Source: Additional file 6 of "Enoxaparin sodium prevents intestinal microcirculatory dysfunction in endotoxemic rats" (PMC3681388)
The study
The authors give anaesthetised male Wistar rats intravenous lipopolysaccharide (LPS, 15 mg/kg) to induce endotoxemia, with or without the anticoagulant enoxaparin sodium (400 IU/kg, a low-molecular-weight heparin that inhibits factor Xa), and examine the microcirculation of an exteriorised segment of terminal ileum. Sham-operated rats are the control.

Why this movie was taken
It is the example of intestinal muscle from the LPS + enoxaparin group; companion movies show mucosa and muscle from the sham and LPS groups. It was filmed with a sidestream dark-field video microscope, which lights the tissue with polarised green light. No dye is used: hemoglobin in red blood cells absorbs the light, so blood-containing vessels look dark on a pale background. Single greyscale panel with black side bars. The paper's microscope imaging was done 240 min after the start of the protocol, as 10 s sequences; no clock or scale bar is visible in the frames shown, and the exact duration and scale of this clip are not stated. Small vessels are defined as under 20 µm wide.

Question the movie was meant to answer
In a rat given LPS and enoxaparin, which small vessels of the intestinal muscle carry blood, and is flow in each absent, intermittent, sluggish or continuous?

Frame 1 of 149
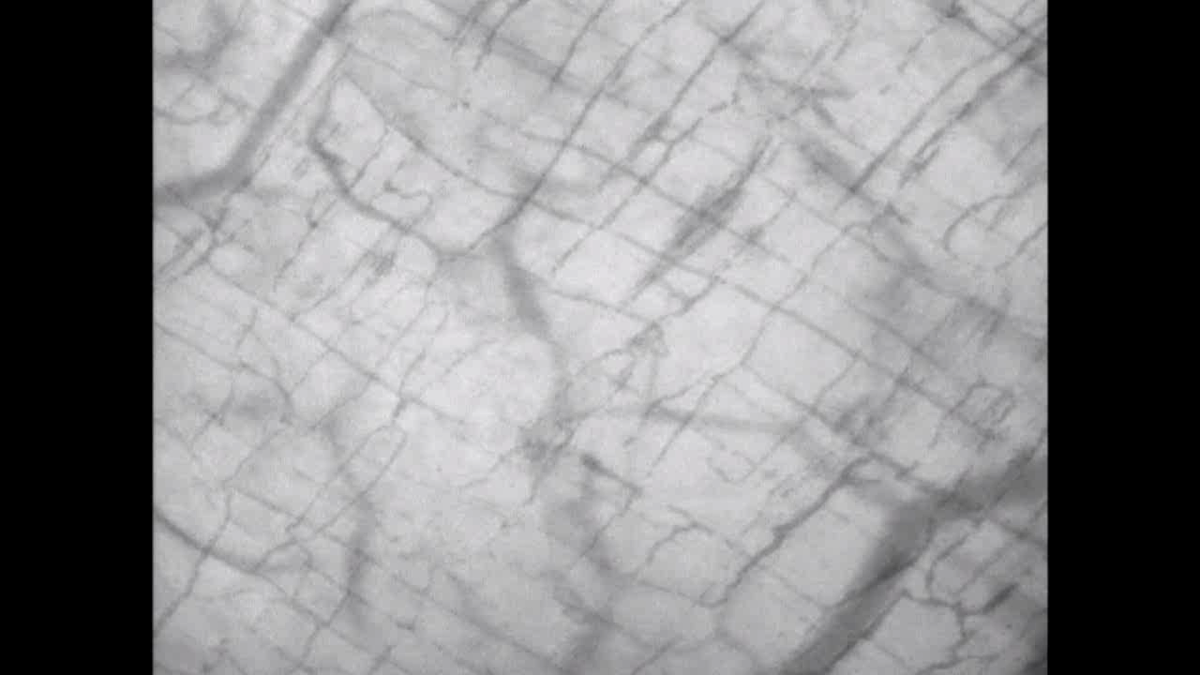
The wall muscle of the rat ileum is built from two smooth-muscle layers, longitudinal outside and circular inside, and its capillaries run along the fibres of each. That explains the lattice here: two sets of fine, nearly straight vessels crossing at close to right angles, joined by short, winding links. Broader, blurred trunks, probably venules and arterioles in deeper planes including the submucosa, appear to feed or drain this mesh. Normally red cells pass through such capillaries in single file, delivering oxygen to contracting muscle.

In endotoxemia generally, LPS activates leukocytes and endothelium, induces tissue factor and promotes thrombin and fibrin formation; adherent leukocytes, stiffened red cells and failing arteriolar control can also stop capillary flow. Enoxaparin, acting through antithrombin, inhibits factor Xa and so limits thrombin generation. The test is whether muscle capillaries stay perfused when that arm is blocked.

At this moment many capillaries in both orientations contain red cells, since only hemoglobin darkens them. Some are continuous lines, while others look beaded or broken, which could mean plasma gaps between cells or vessels leaving focus. Capillaries holding only plasma would be invisible. Stalled and moving red cells look alike in one frame, so flow remains undetermined.

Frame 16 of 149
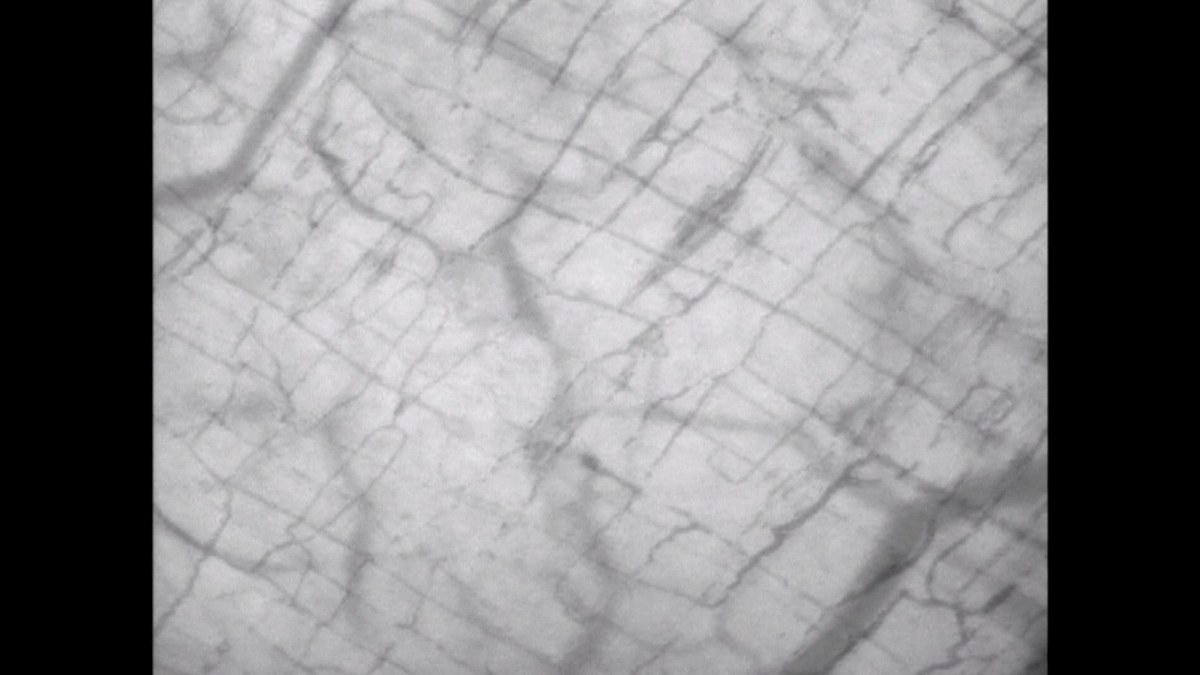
Red cells are moving through part of the muscle's capillary network, while other filled branches show no movement. Beside the trunk of the branching vessel, a faint C-shaped capillary carries red-cell groups and plasma gaps upward from its base, advancing about 0.6 of its visible width per frame. The capillary that enters this base, running along one fibre direction, brings cells in at about one width per frame, and a sister branch carries some of them off at about half a width per frame. The base is therefore a working bifurcation, where one stream of red cells divides between two paths.

Flow is uneven. A stepped capillary beyond the spindle-shaped dark patch moves at only about 0.15 width per frame, which looks sluggish, whereas the straight upper arm of the branching vessel keeps a fixed pattern. That fits a stopped column, although very dense, uniform flow could look the same.

Fine capillaries sharpen mainly because the image itself sharpens, so this is not recruitment. The vessels keep their spacing and width, with no contraction squeezing them.

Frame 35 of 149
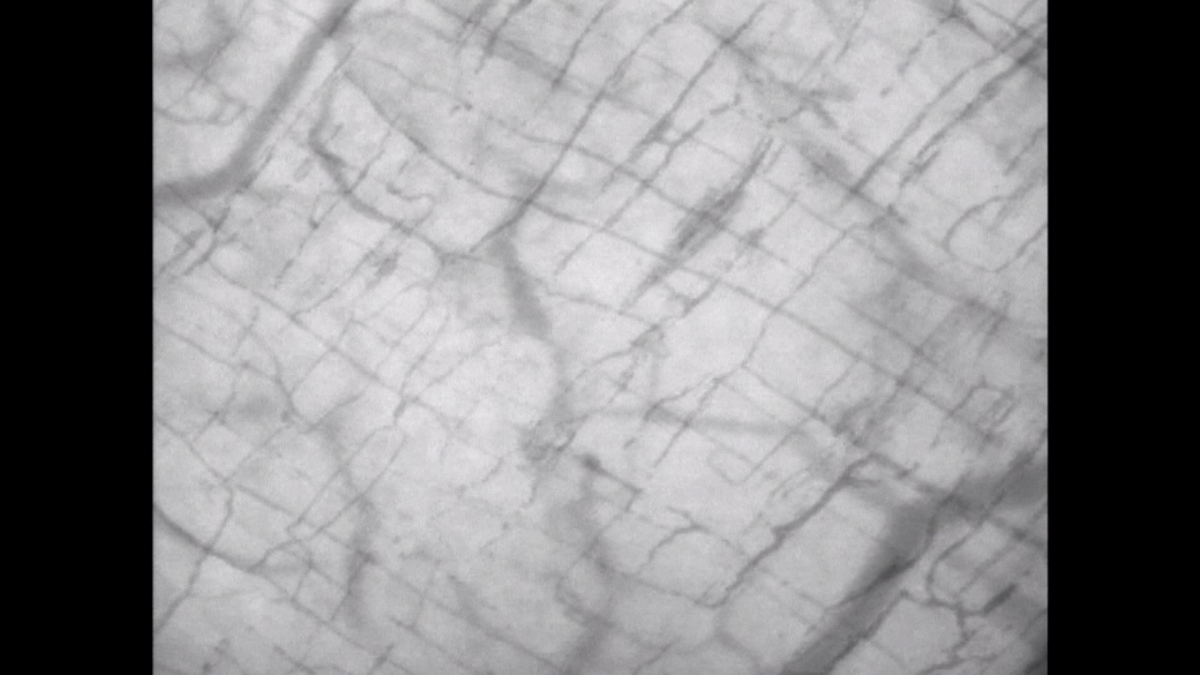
Flow continues in the same capillaries and in the same directions, so they are perfused, not merely filled. In the C-shaped capillary red-cell groups still leave the base at over half a width per frame. In its sister branch a long stretch of plasma travels along, and movement there slows to about 0.35 width per frame. Red cells are thus being shared unevenly at the bifurcation, as expected where daughter branches draw different flows.

The beaded link near the upper end of the spindle behaves differently. Its dark groups and pale gaps keep their places, with no displacement along the link. Trapped red cells separated by plasma would look like this, as would a vessel weaving through focus, but passing single-file cells would not.

The pair of dark spots also splits into two behaviours. One spot stays steady, while its neighbour darkens and lightens from frame to frame at the end of a flickering capillary. That neighbour is probably a perfused capillary turning out of focus.

The spindle and its parallel strands do not move or spread, so there is no active bleeding.

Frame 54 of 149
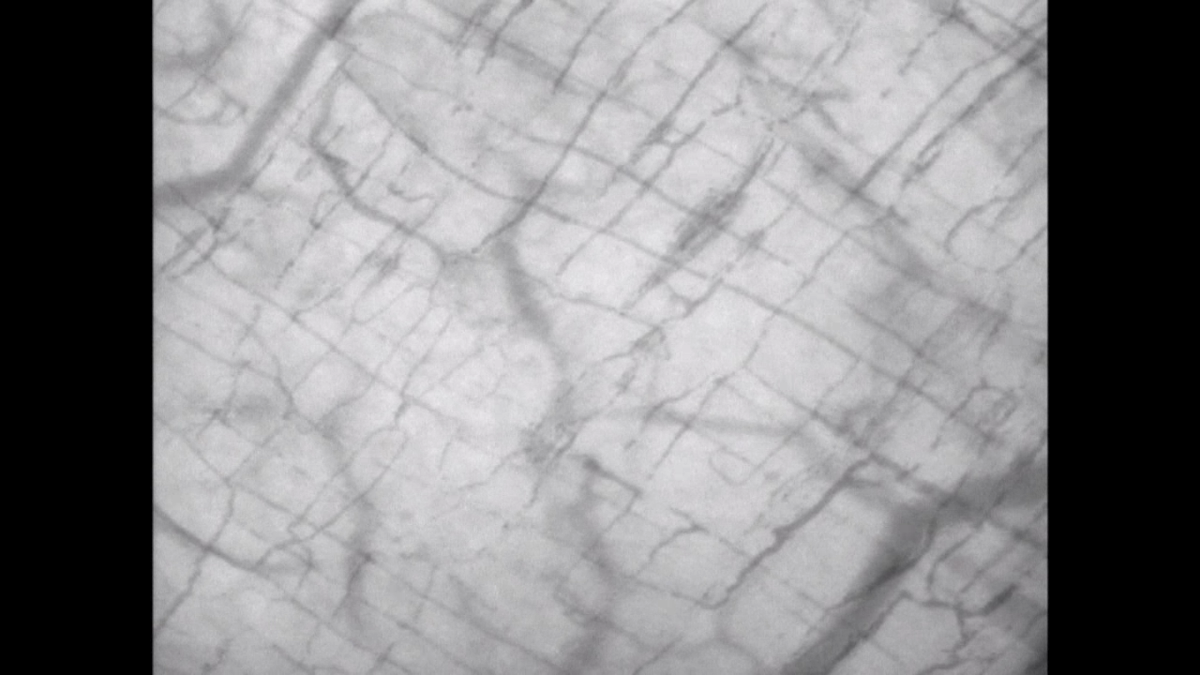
The perfused capillaries keep flowing while the static ones stay static, so this muscle contains working and non-working paths side by side. The C-shaped capillary carries red-cell groups away from its base at about 0.6 width per frame, and its sister branch, after its slow spell, begins to speed up again.

A thin, straight capillary that crosses the blurred crosswise trunk shows what a passing plasma gap does. A pale stretch enters at its far end at about frame 40 and moves steadily toward the small loop below the trunk at about half a width per frame, so the segment beside the loop starts to lose darkness. This is a change in red-cell content during continuous flow, not a stop.

The beaded link above the spindle still keeps its dark groups in place, which argues for stopped cells or an uneven path through focus, not flow. The spindle neither spreads nor blurs, and fine strands run from its ends along the fibres, favouring clustered vessels over an active leak.

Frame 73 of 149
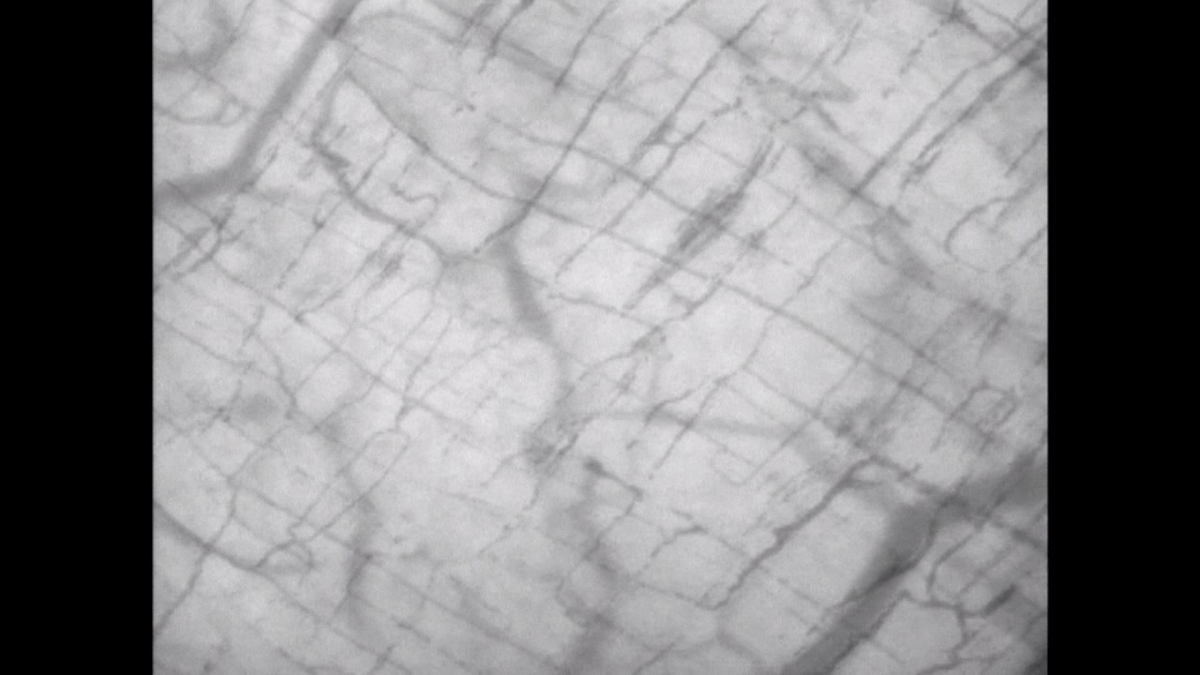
The two branches of the bifurcation now shift in opposite directions. Red cells in the C-shaped capillary slow from nearly 0.6 to under 0.5 width per frame, while those in its sister branch quicken from about 0.5 to 0.7. A change in the balance of downstream resistance or pressure would divert blood this way, but the cause is not visible; neither path stops.

The small loop below the blurred crosswise trunk grows paler as plasma arrives from the straight capillary feeding it. Red cells still pass through, so this is a low-hematocrit spell within continuous flow.

Beside the curved vessel, the winding capillary also carries cells, at about half a width per frame, toward the end farther from its long limb. It was therefore already perfused, and its gain in outline is not new recruitment. The stepped capillary beyond the spindle remains much slower, at about a quarter of a width per frame.

The spindle and the beaded link stay fixed, so perfusion remains patchy.

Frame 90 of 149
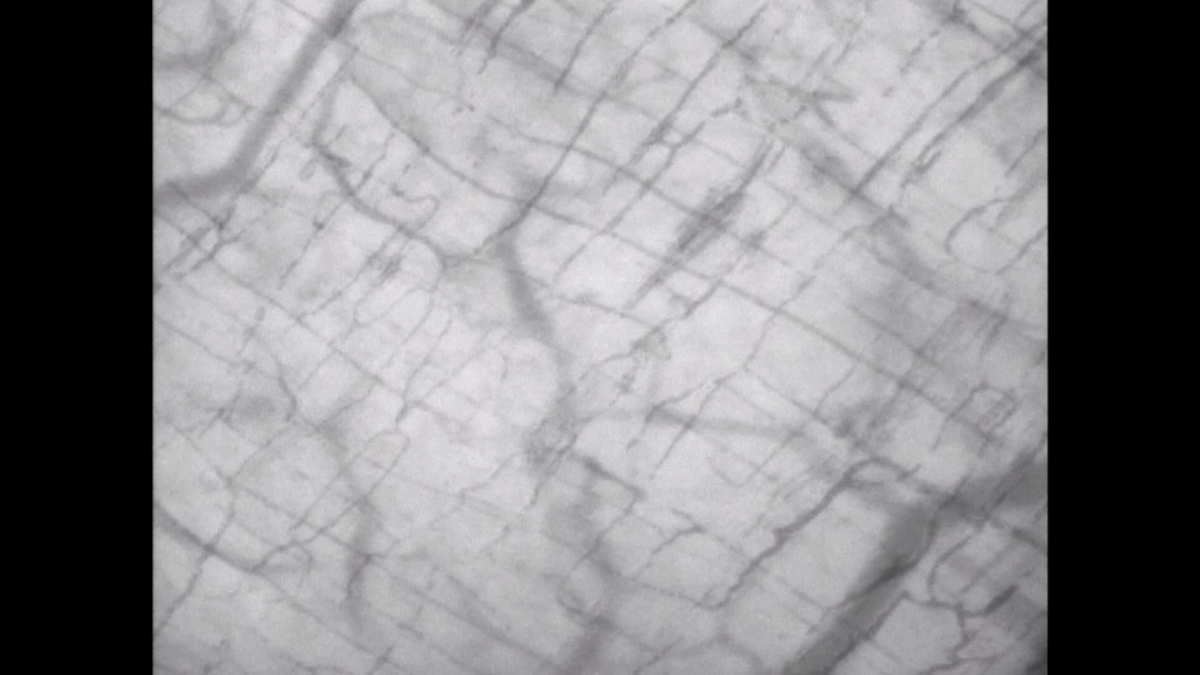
Flow in the C-shaped capillary reaches its slowest, at about 0.4 width per frame, while its sister branch stays fast at about 0.7. Blood is still being redistributed between the two daughters of one bifurcation, without either stopping. The stepped capillary beyond the spindle quickens to about 0.3 width per frame but is still among the slowest moving vessels, with broad groups of cells and plasma following each other along it. This is sluggish but continuous flow over the interval.

The winding capillary beside the curved vessel also keeps moving, so its steady outline reflects replenished red cells and not a held column. The short straight capillary crossing the curved vessel differs: its dark and pale stretches show no traceable displacement. It could hold stalled cells, or carry a column too uniform to follow.

One of the two dark spots still flickers at the end of a capillary while the other stays steady, so only the steady one remains a candidate for trapped cells. The larger vessels keep their width, so no arteriolar constriction or dilation is evident.

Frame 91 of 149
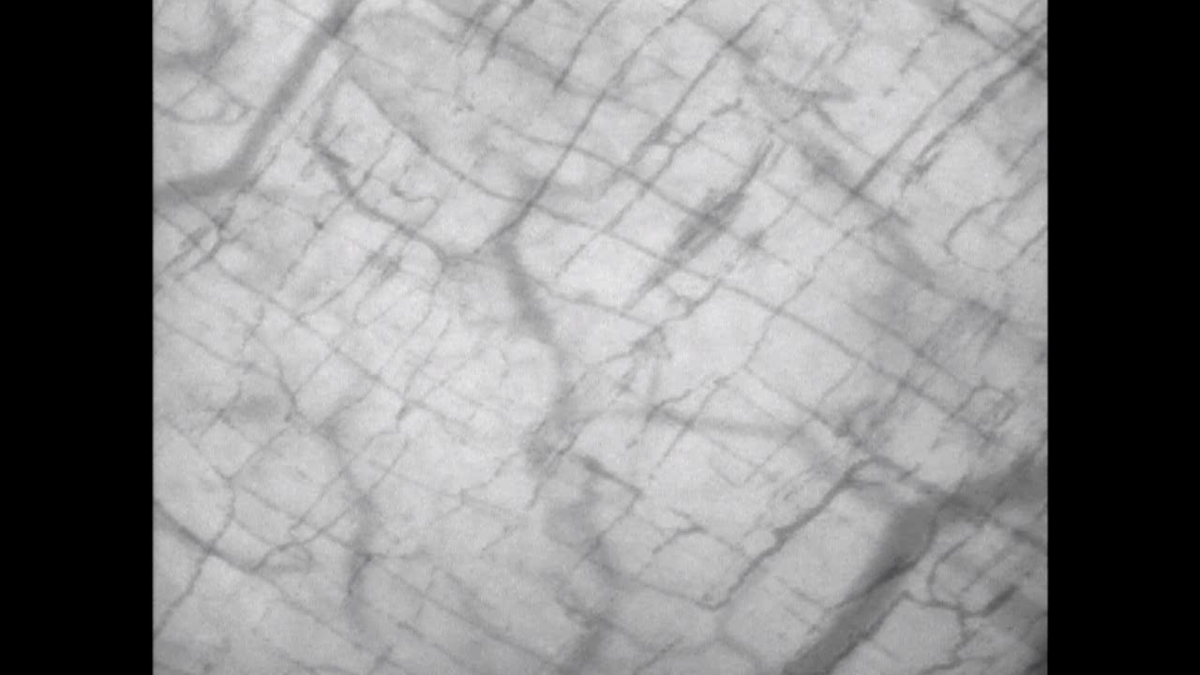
The muscle's capillary bed shows no change in flow across this single-frame step. Fine texture shifts across the whole field at once, including tissue between vessels, so it comes from a refresh of the compressed image and not from red cells halting or starting everywhere together. The main vessels in both fibre directions keep their course and width.

The moving red-cell groups continue through this step. In the C-shaped capillary and its sister branch, dark groups seen before it reappear farther along on the same path, less than one capillary width ahead, as expected from their earlier speed. Such a small advance is hard to recognise from two frames alone, which is why neighbouring capillaries may look merely uneven here.

The pair of dark spots loses some crispness in the same step. That says nothing about whether cells are trapped there, since the surrounding detail is redrawn too.

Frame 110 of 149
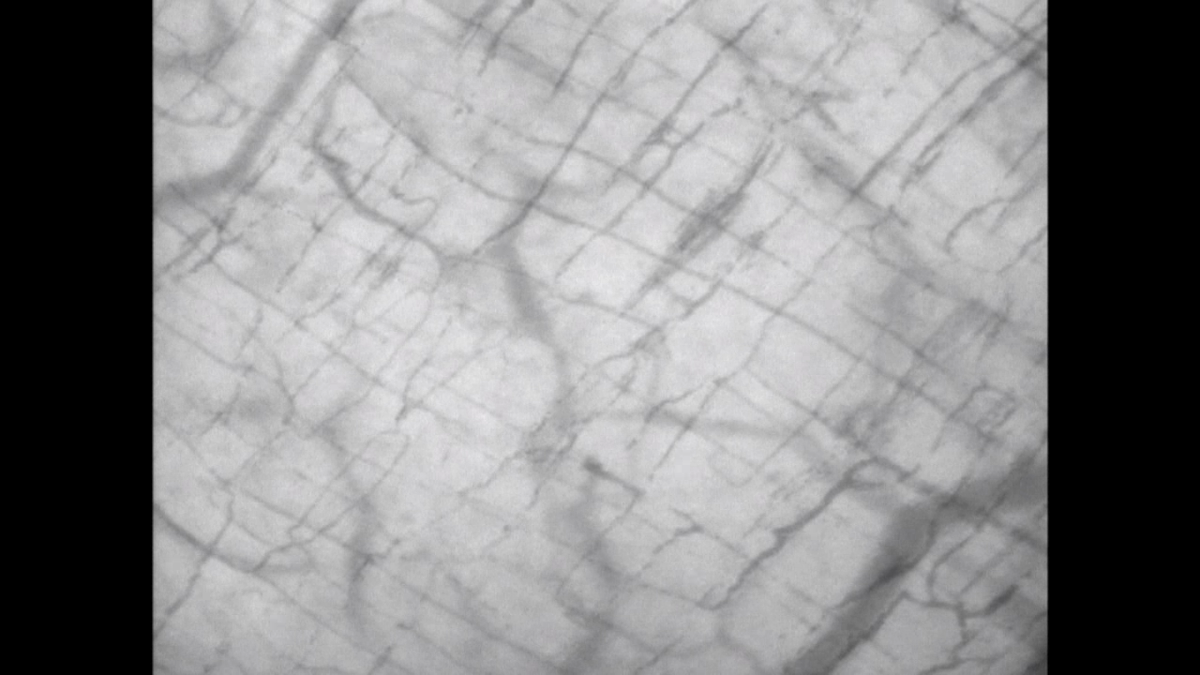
The C-shaped capillary recovers its flow, from under 0.5 to about 0.6 width per frame, and late in the interval its sister branch falls from about 0.7 to 0.4. The redistribution at their shared base is therefore reversible. A passive shift in resistance as red-cell-rich or plasma-rich stretches enter each branch could do this, as could a change in tone upstream; no arteriole visibly changes width.

The hairpins and winding capillary look smoother again as the image settles. Cells keep moving in the winding capillary, and the hairpins flicker as passing red cells would make them, so the smoother outlines are not recruitment.

The pair of dark spots returns, one steady and one flickering. The beaded link above the spindle keeps the same groups in the same places, so its paler upper end is not a gap travelling through. The stepped capillary beyond the spindle still moves slowly, at about 0.2 width per frame. Working and apparently stopped capillaries thus remain neighbours.

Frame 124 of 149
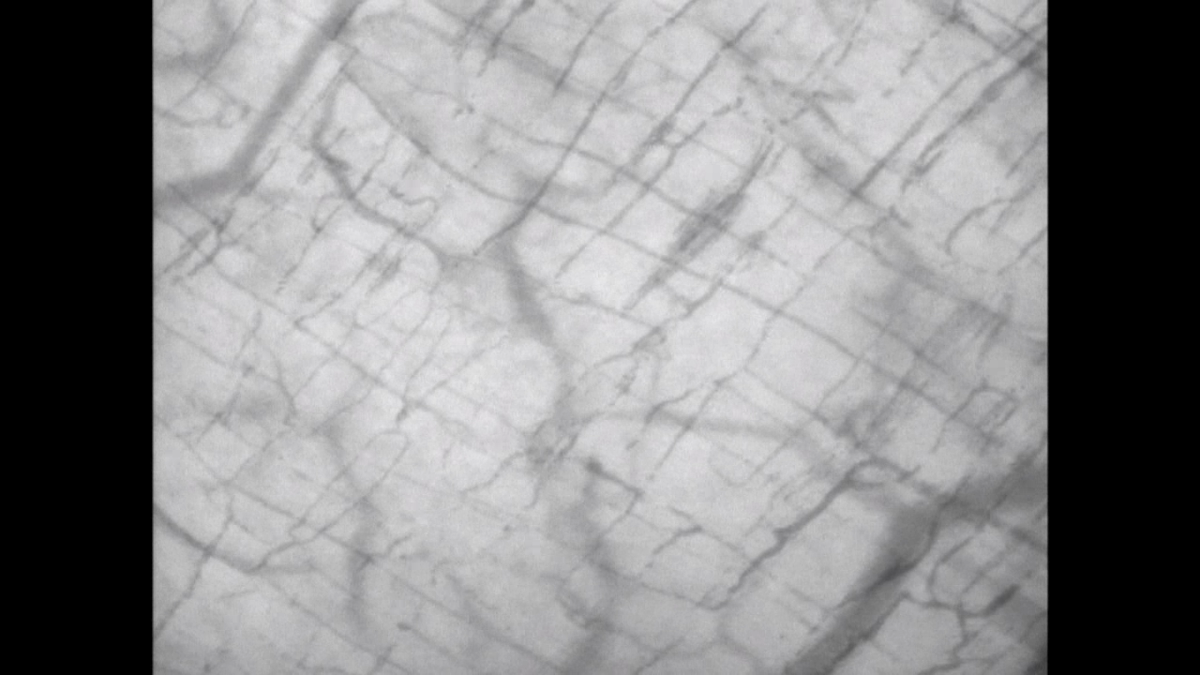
The perfused capillaries continue in the same directions. The C-shaped capillary keeps a speed of about 0.6 width per frame or slightly more, while its sister branch runs slower, at about 0.4 to 0.5. The stepped capillary beyond the spindle falls back to about 0.15 width per frame, so it remains sluggish without stopping.

The short capillary running along the fibres below the curved vessel is different. Its free-looking end appears as a row of small dark dots, but the dots stay where they are. Cells in single-file flow would have moved on within this many frames, so stopped red cells separated by plasma, or a vessel leaving the focal plane, fit better. The capillary limb just above it does carry moving cells, so flow probably leaves by another branch before reaching this end.

The beaded link above the spindle also holds the same dots. The spindle does not spread, and the mesh keeps its spacing, so there is no sign of bleeding or muscle contraction.

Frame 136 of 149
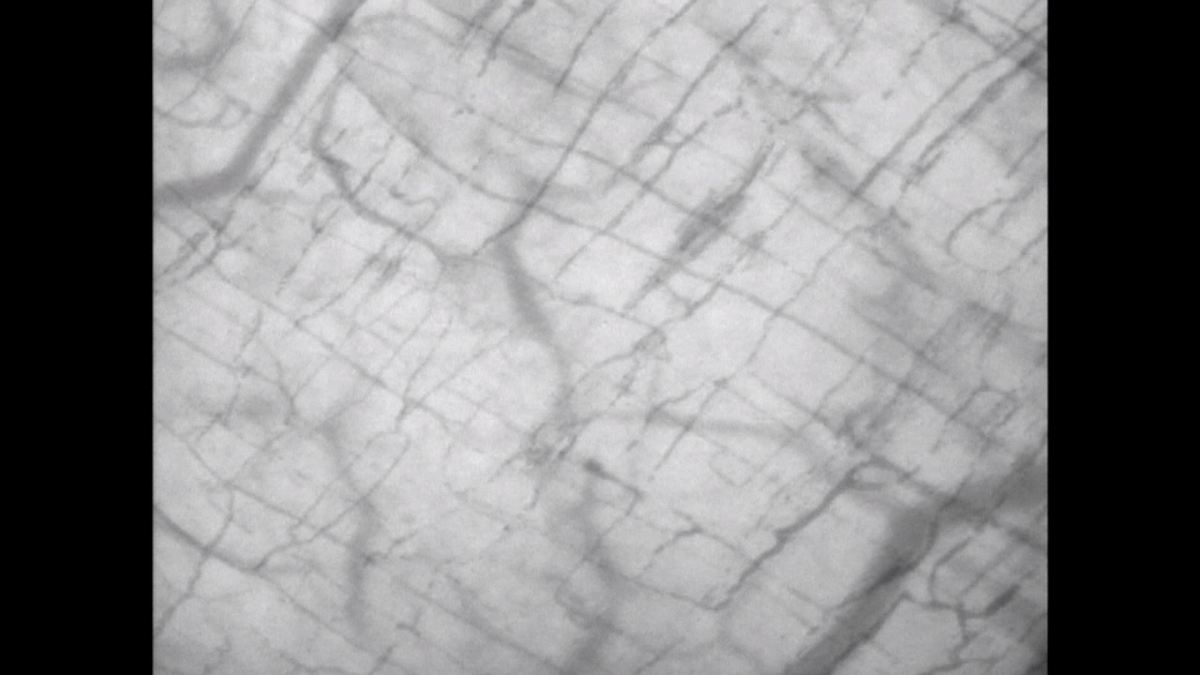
Flow in the C-shaped capillary is now at its fastest, about 0.8 width per frame, while its sister branch stays near 0.4. A new plasma-rich stretch enters that sister branch and travels along it. The capillaries at this bifurcation keep trading flow without either one stopping, which is what a connected, perfused network can do.

Fine capillaries below the curved vessel look slightly more broken at the end of the interval, but no abrupt change runs through the field there. Small differences between single frames in this group are within what moving cells and image noise produce, so they do not show a simultaneous stop. The short capillary with the dotted free end still shows no displacement.

The spindle keeps its size and its strands, so there is no active bleeding. The main vessels also keep their width. The picture remains mixed: continuous flow in many fine capillaries, slow flow in the stepped one, and no detectable movement in several dark, sharply outlined ones.

